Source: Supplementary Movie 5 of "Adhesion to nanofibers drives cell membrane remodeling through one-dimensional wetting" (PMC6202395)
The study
The authors infect cultured human umbilical vein endothelial cells (HUVEC) with Neisseria meningitidis, a bacterium carrying thin retractile fibres called type IV pili, and study how the host plasma membrane is reshaped where bacteria adhere.

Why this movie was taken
It is the high-speed recording of wild-type bacteria on cells with no drug treatment. The HUVEC expresses GFP-F (farnesylated GFP), a plasma membrane marker, shown in inverted contrast, so darker means more GFP-F. The authors read discrete dots of this signal next to bacteria as plasma membrane protrusions of the host cell. The bacteria carry the near-infrared protein iRFP, but only one channel can be recorded at high speed, so they are not shown in their own colour; the yellow ellipse marks where 3 bacteria were located just before recording. Single panel, live oblique illumination imaging at 37 °C, 61 frames at about 6 per second, clock from 0.00 to 9.60 s. Scale bar 2 µm.

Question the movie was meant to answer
How does the host membrane signal around individual bacteria behave over about ten seconds?

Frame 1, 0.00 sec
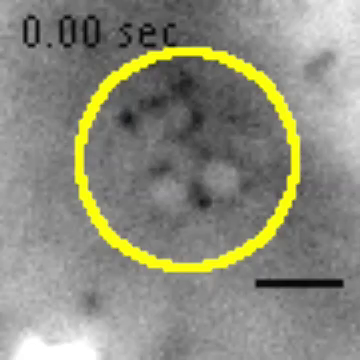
The endothelial cell is meeting three meningococci at its surface, and its plasma membrane is already unevenly distributed around them. GFP-F is held in the inner leaflet of that membrane by its farnesyl lipid, so a local excess of signal means more membrane in that spot, such as a fold or a finger-like protrusion, rather than a particular receptor. The bacteria are cocci roughly a micrometre across, and their type IV pili extend, bind the host and retract with force. From other work, adhesion by these pili also recruits host receptors and cortical actin, though neither is labelled here.

In this frame GFP-F gathers into about half a dozen discrete dots and short streaks, most near the optical resolution limit. Several line the edges of paler, rounded patches about 0.8 µm wide, two distinct and one fainter. These patches are probably the bacterial bodies, which carry no GFP-F, although the bacteria themselves are not imaged. Such dots are sparse on the membrane outside the marked area, which fits a local response to adhesion.

A still image cannot separate protrusions from vesicles or static folds. The recording now asks whether these structures stay put, or move and turn over within seconds.

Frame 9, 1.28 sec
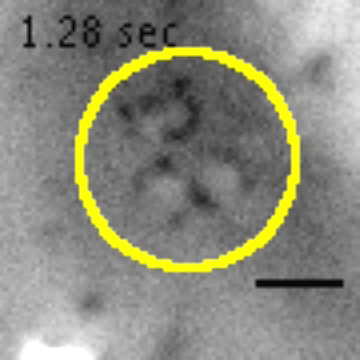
The endothelial membrane around the bacteria is being rearranged in under a second, while the two distinct bacterial bodies hardly move. The clearest change is at the third, fainter patch: GFP-F beside it extends into a curved band that hugs the patch's side and underside, the underside filling in between about 0.5 and 0.8 s and still there at 1.28 s. A second pale lobe lies about 0.7 µm away under the outer dots, so the third bacterium may be a dividing pair, or its outline may be only partly marked by this band.

Other structures persist but change shape. The membrane between the two lower bacteria goes from a compact dot to a slanted wedge. The outermost dot of the upper group loses about a third of its contrast at 0.8 s and shifts about 0.2 µm. On the free side of the lower-right bacterium, a dot strengthens from 0.3 s, peaks at 0.6-1.0 s and then weakens, so a site can come and go within about a second.

A band of roughly half a micrometre forming this quickly outpaces typical actin-driven filopodial growth. Probably an existing flexible protrusion swung or slid along the bacterium, perhaps held by pili, although movement into focus could contribute. Stable sites with mobile shapes suit tethered protrusions better than freely drifting vesicles, but a visible base is lacking.

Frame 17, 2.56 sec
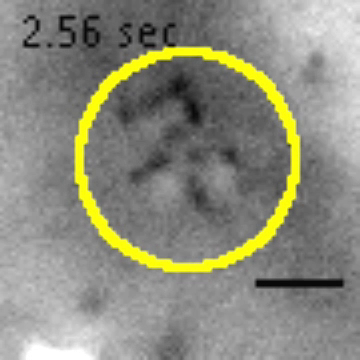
The endothelial membrane keeps rearranging around bacteria that hardly move, and neighbouring structures now change in opposite directions. GFP-F above the lower-left bacterium passes from a dot to paired dots at about 2.1 s, then to a streak roughly 1 µm long along its edge. New dots settle on the upper rim of the lower-right bacterium from about 1.8 s. Meanwhile the small spot beneath the lower-left bacterium is lost, and the band around the third bacterium thins underneath while its side becomes denser.

A single focus shift would hardly produce such opposed changes. A lipid-anchored protein should also diffuse out of a flat patch within about a second, so these concentrations probably reflect membrane shape. The dot-to-streak change is what a flexible protrusion would show when tilting from end-on to lying flat against a bacterium, although two protrusions meeting could look the same. Thermal motion, actin or pilus pulling could drive this; the movie cannot yet distinguish them.

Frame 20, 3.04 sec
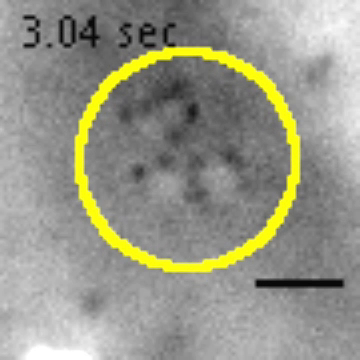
The endothelial membrane beside the bacteria switches from elongated to punctate forms within half a second, while the presumed bacterial bodies stay put. Above the lower-left bacterium, the GFP-F streak breaks in the middle by about 2.7 s and leaves two dots roughly 0.7 µm apart, the outer one now compact and dense. This weakens my earlier picture of one protrusion tilting flat: two neighbouring protrusions that lean together and separate now fit better, although a single bent one crossing the focal plane remains possible.

Around the third bacterium, membrane underneath it sharpens again, forming a hook at 2.7–2.9 s that resolves into separate dots by 3.04 s. Membrane between the two lower bacteria also narrows along one bacterium's edge, then shortens. Dots returning near earlier sites suggest protrusions with fixed bases and mobile shafts, probably without fresh growth each time. Because several sites became punctate almost together, a small focus change may contribute.

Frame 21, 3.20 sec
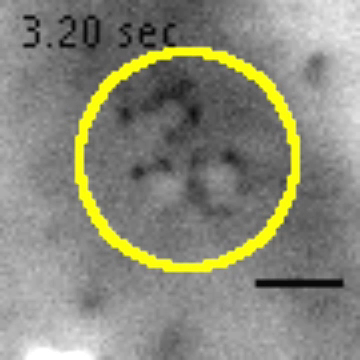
The endothelial membrane swings back from punctate to elongated forms within a single 0.16 s frame, while the presumed bacteria and most dot positions hold. GFP-F weakly re-bridges the two dots above the lower-left bacterium without shifting them. This makes one arched protrusion or fold, with its middle crossing the focal plane, as plausible again as the two separate protrusions I favoured last time.

Membrane on the inner side of the lower-right bacterium becomes a more continuous curved band, with a faint tail reaching about half a micrometre beneath it. Dots along the third bacterium's upper edge likewise join into a band.

The tail is not new ground: similar tails ran along the same edge at about 2.1-2.6 s and had shortened by 3.04 s. It therefore need not have grown its whole length in one frame. Probably membrane that was already there swung, slid or tilted back into view, possibly along a pilus that stayed in place. Single gonococcal pili retract at about 1-2 µm/s (PMC3691265), so pilus movement could shift a dot by only 0.2-0.3 µm between frames. Near-simultaneous changes, including a reshaped spot away from the bacteria, keep a small focus shift possible, and one frame cannot show persistence.

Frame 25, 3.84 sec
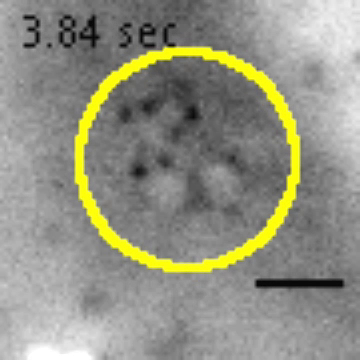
The endothelial membrane is redistributing among nearly fixed sites around the bacteria, with each site changing on its own schedule. Along the third bacterium's upper edge, the roughly 1 µm GFP-F band persists to about 3.5 s, then gives way by 3.68 s to a compact dot at its outer end while the rest fades. Its outermost neighbour blurs and re-sharpens by 3.84 s, yet the dense dot on the opposite side barely changes. Such unequal behaviour within a micron makes a uniform focus shift insufficient and suits separately tethered, flexible protrusions, probably swinging between flat and end-on.

The bridge above the lower-left bacterium is gone by 3.36 s, so last note's continuous arch loses support. Its two dots keep their places, the inner denser at 3.52 s and the outer at 3.84 s. The tail beneath the lower-right bacterium also fades within a few frames, and the membrane between the lower bacteria becomes a wedge again. Rapid returns to earlier shapes favour reuse of existing membrane over fresh actin-driven growth, although the force remains unresolved.

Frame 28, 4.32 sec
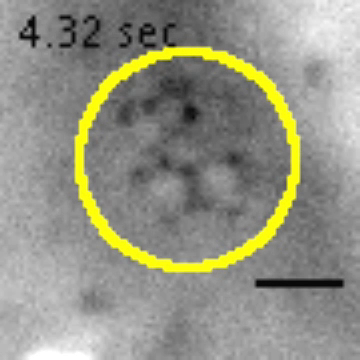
The endothelial membrane is shifting among the same sites around the bacteria, and now one of its densest concentrations gives way. The outer dot above the lower-left bacterium stays dense through 4.16 s, then loses almost half of its contrast by 4.32 s without leaving its place, while its inner neighbour holds position.

Between the two lower bacteria, GFP-F fills the gap at 4.00 s as a continuous strand nearly 1 µm long, running up from the lower wedge. The strand persists, and by 4.32 s its upper end condenses into a dot about half a micrometre from the inner dot. Since the strand formed while the outer dot was still dense, membrane need not have passed from one to the other: a protrusion tilting out of focus while another extends or leans into the gap is probably enough, and bleaching would not be so selective.

Around the third bacterium, dots join into an arc about 1.5 µm long at 4.00 s and separate again by 4.16 s, so this linkage is as brief as the earlier bridge. The two outer dots then soften along with the lost one, so a slight local tilt of the membrane could contribute. The dense dot on the third bacterium's opposite side and the one on the lower-right bacterium's rim persist, which argues against general defocus and suits separately tethered protrusions.

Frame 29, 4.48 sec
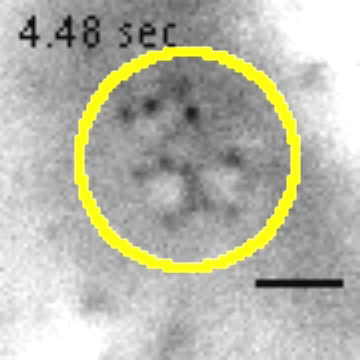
The endothelial membrane regains a compact concentration beside the third bacterium within one 0.16 s frame, while the site lost above the lower-left bacterium stays weak. Of the third bacterium's two outer GFP-F dots, the inner one deepens strongly in place and the outermost becomes more compact with little change in depth; the dense dot opposite holds. Because these sites recover without the lost one, the shared local tilt I suggested last time now looks less likely, and independently moving protrusions fit better.

Between the two lower bacteria, the strand present since 4.00 s is still unbroken, and its upper dot now merges into it, so membrane has bridged this gap for about half a second. That outlasts the one-frame bridges seen elsewhere and makes a chance flicker unlikely; a protrusion lying along the cleft, or two leaning together, would explain it. The spot beneath the lower-left bacterium is also returning.

The surrounding signal pales abruptly across the whole field in this frame alone, which is a change of display scaling or exposure and not membrane loss, so modest density differences should be read cautiously.

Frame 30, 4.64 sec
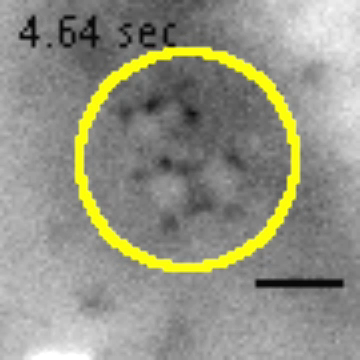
The endothelial membrane between the two lower bacteria comes apart within 0.16 s, ending a strand that had bridged the gap from 4.00 to 4.48 s. GFP-F is now weak along its middle, leaving a compact wedge below and a small patch above, beside the inner dot over the lower-left bacterium. So the contact held for about half a second but was lost within a frame, as expected if a protrusion swung away or two of them separated, and faster than a strand dismantled gradually. The inner dot and the spot beneath the same bacterium sharpen in place, while the outer site lost at 4.32 s stays faint.

Meanwhile the dot on the lower-right bacterium's rim draws out into a short slanted streak along its edge, and two dots beside the third bacterium lengthen slightly. Some sites becoming compact as others elongate is hard to get from one focus change; it suits protrusions that tilt independently about held bases, though the bases remain unseen.

The surrounding signal darkens again, confirming that the pale frame at 4.48 s was not membrane loss.

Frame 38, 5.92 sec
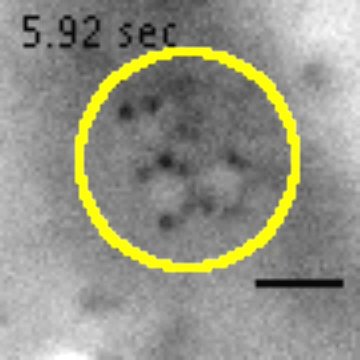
The endothelial membrane now gives up one of its most persistent concentrations, the dense dot on the third bacterium's opposite side, so even stable sites are only temporarily stable. At 4.80-4.96 s GFP-F there runs down from the dot into a streak along the bacterial edge, with a fainter trace upward at 4.80 s. The dot is dense again at 5.28 s with an extension still below it, curves downward by 5.44 s, then spreads and falls to a faint patch about 0.4 µm below its original place by 5.92 s. The repeated lean to the same side before dimming suggests a flexible protrusion swinging down about an unseen base, or membrane drawn along a pilus toward the bacterium; tilting out of focus and retraction both remain possible.

Meanwhile the outermost dot beside the same bacterium becomes dense and compact, and those above and beneath the lower-left bacterium strengthen in place, so bleaching or general defocus does not explain the loss. Membrane between the lower bacteria links briefly to the spot beneath at 5.12 s and again at 5.60 s, then separates into small dots. The two lower bodies barely shift, so protrusion movement does not require them to move.

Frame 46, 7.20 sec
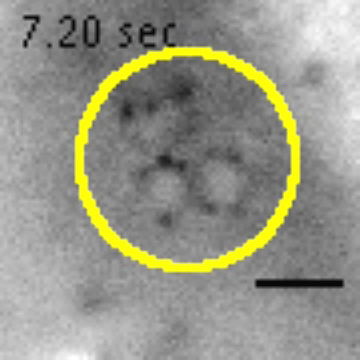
The endothelial membrane builds up again beside the third bacterium, but at a different site from the dot just lost. From faint signal, GFP-F condenses by 6.40-6.56 s into a dense concentration that persists, somewhat spread, to 7.20 s and joins the two outer dots in a row about 1.4 µm long over the upper edge. It lies about half a micrometre above the lost dot, at a spot that already held membrane during the first two seconds. The lost dot's own place stays near background, so it has not returned. A faint strand runs down from the upper site at 6.72 s toward remaining faint signal below, so one long protrusion lying between the two, or two neighbours, are both possible. From other work, host membrane forms tubes along bound pili (PMC12647851), so a pilus lying there could make membrane return to a fixed place, though none is visible here.

Membrane at the lower-right bacterium takes the opposite course. Its rim dot stays compact to 6.88 s, then loses about 40% of its contrast by 7.04 s as weak spots appear around the bacterium's edge, as if a protrusion had laid against it. Over the lower-left bacterium, the dense dot keeps its place while a short arm follows the bacterial edge. Neighbouring protrusions still appear to move independently.

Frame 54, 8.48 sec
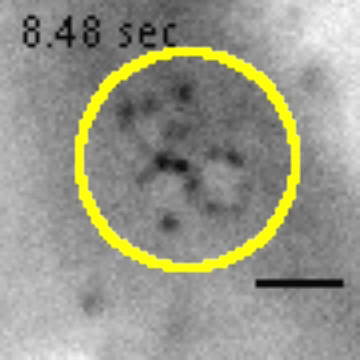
The endothelial membrane is gathering around the lower-left bacterium, and more steadily than in the earlier one-frame switches. The short arm beside the dense dot extends down toward the neighbouring bacterium by 7.68 s. It then condenses, and by 8.32-8.48 s GFP-F forms two touching dense dots about 0.4 µm apart. With a streak on one flank and a spot on the other, they make a broken arc roughly 1.5 µm long. On the bacterium's opposite edge, the isolated spot beneath it also deepens, by more than half between about 7.7 and 8.3 s. Membrane is thus building up on both sides of one bacterium at once. A second protrusion may have tilted upright beside the first, but the arm has been strengthening for several seconds, slow enough for added membrane, spreading along pili or actin-driven growth to contribute.

Membrane on the lower-right bacterium's rim sharpens again from 8.00 s where it had weakened at 7.04 s, with a second dot beside it, so that protrusion had probably tilted aside, though withdrawal and return would look the same. The third bacterium's row loosens into separate dots while its innermost strengthens. The sharper gains at the lower-left bacterium than in the outer dots of that row argue against brighter illumination or refocusing alone.

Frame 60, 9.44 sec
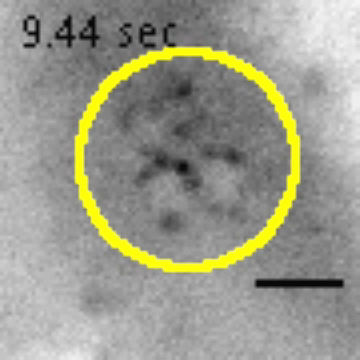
The endothelial membrane keeps its arc over the lower-left bacterium while losing its compact concentrations on the third bacterium's outer side. There, the two outer GFP-F dots are dense at 8.64 s and fade almost in step, the outermost by 8.96 s and its neighbour by 9.12 s, leaving faint curved streaks along the bacterial edge at 9.44 s. Those streaks suit protrusions laid flat or tilted out of focus, although retraction remains possible. The third dot of that row spreads and then sharpens in place, and a compact dot gathers on the bacterium's inner, lower side by 9.28 s, so the loss is local and the same bacterium gains membrane elsewhere.

The lower-left arc has now lasted over a second, longer than the earlier brief bridges. Its outer dot thins as the inner one and the flank streak strengthen, and from 9.12 s a faint short arm of about 0.4 µm points away from the bacterium. This fork suggests at least two neighbouring protrusions, or one branched one, with a tip not held to the bacterial surface. The spot beneath the bacterium stays dense to 9.12 s and then weakens. With the lower bacteria almost still, sites of membrane accumulation outlast their shapes; this recording alone does not show what drives the movement.

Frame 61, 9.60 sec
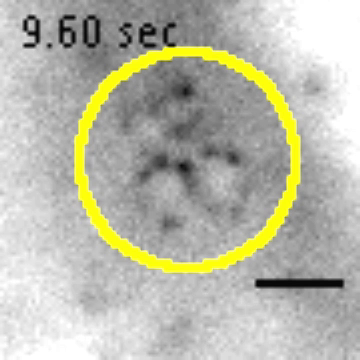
The endothelial membrane ends the recording with its sites of accumulation held around the bacteria while their finest extensions still change. GFP-F keeps the arc over the lower-left bacterium and its flank streak, but the short arm pointing away fades by about half within 0.16 s, leaving a faint spot. A fixed branch, which I allowed last time, now looks less likely than a free protrusion tip swinging through focus, although the arm was always close to the noise. The spot below the arc's dense inner dot blurs into a tail along the bacterial edge, and the third bacterium's outer streaks stay weak with no return of their dots. The surrounding signal pales abruptly as at 4.48 s, from display scaling or exposure, so small density differences mean little.

Over about ten seconds, then, membrane signal remains beside nearly still lower bacteria while individual dots bend, link, fade and often reappear near earlier sites, on top of a slower build-up over the lower-left bacterium. In the study's companion recordings, dots beside bacteria that cannot retract their pili stay almost fixed for as long, whereas dots on a cytochalasin D-treated cell keep rearranging. Pilus retraction is therefore the likeliest main driver, with thermal motion alone and actin assembly less likely, though each comparison is one example and neither pili nor protrusion bases are seen here.

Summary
Endothelial plasma membrane forms local accumulations beside adherent meningococci, probably flexible protrusions, whose shapes change within 0.16 s at sites that last for seconds. Farnesyl-anchored GFP-F reports membrane amount; pale rounded patches are presumably the unlabelled bacteria. The two lower ones stay within about 0.25 µm; the third is less clearly outlined.

At 0.00 s membrane already forms dots around all three. Beside the third bacterium a curved band appears by 0.8 s. Above the lower-left one a dot becomes a streak, then two dots by 3.04 s, briefly bridged at 3.20 s. A strand joins membrane between the lower bacteria from 4.00 to 4.48 s and breaks by 4.64 s. The third bacterium's persistent dot leans down its edge and dims by 5.92 s without returning; from 6.4 s membrane condenses at a separate site about half a micrometre above it, occupied earlier. Membrane slowly gathers over the lower-left bacterium, condensing into an arc by 8.3-8.5 s that persists to 9.60 s, while a spot beneath it peaks at 8.3-9.1 s. The third bacterium's two outer dots fade by 9.12 s.

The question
Host membrane around the bacteria behaves as persistent sites with rapidly changing shapes. GFP-F dots bend, link, fade and reappear near earlier positions, and neighbours change independently. The movie answers clearly how the signal behaves: the strand broken between 4.48 and 4.64 s shows speed; the leaning dot at 4.80-5.92 s shows mobility; the inner dot above the lower-left bacterium, present throughout, shows persistence.

It answers only partly what this means. Flexible, locally anchored protrusions fit best, but single-plane imaging cannot separate tilting from retraction. The driver needs the companion recordings: dots beside pilT bacteria, which cannot retract their pili, vary by about 6-14% in contrast over ten seconds, against 19-83% here, and dots on a cytochalasin D-treated cell still rearrange. This points to pilus retraction more than actin or thermal motion, from one example of each. Other work fits: host membrane spreads as tubes along pili without needing actin polymerization (PMC13458072, PMC12647851).

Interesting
1. Membrane returns to preferred positions: the third bacterium's upper site, dense around 2 s, is weak at 3-6 s and dense again from 6.4 s; the lower-right rim dot weakens by about 40% at 7.04 s and recovers by 8.00 s. A bound pilus or cortical actin may anchor it. Confidence in recurrence is fairly high, in the anchor low. Labelled pili and actin in the same cell could test it.

2. The balance between bacteria shifts: by 9.60 s the lower two have denser upper rims than at 0.00 s, while the third has lost its persistent dot and outer dots. Over the lower-left bacterium this is a rise over several seconds, unlike the one-frame flickers, so membrane may be added there as well as moved. Confidence that the rise is real is fairly high, in net growth low; fast volumetric imaging and longer recordings would test it.

3. GFP-F is reduced over the bacterial bodies, although membrane beneath a bacterium resting on the cell should still fluoresce. Bacteria may sit in indentations or exclude membrane folds; optical effects could also contribute. Confidence is low to moderate. Electron microscopy, or a second membrane dye with non-adherent beads as controls, could test it.

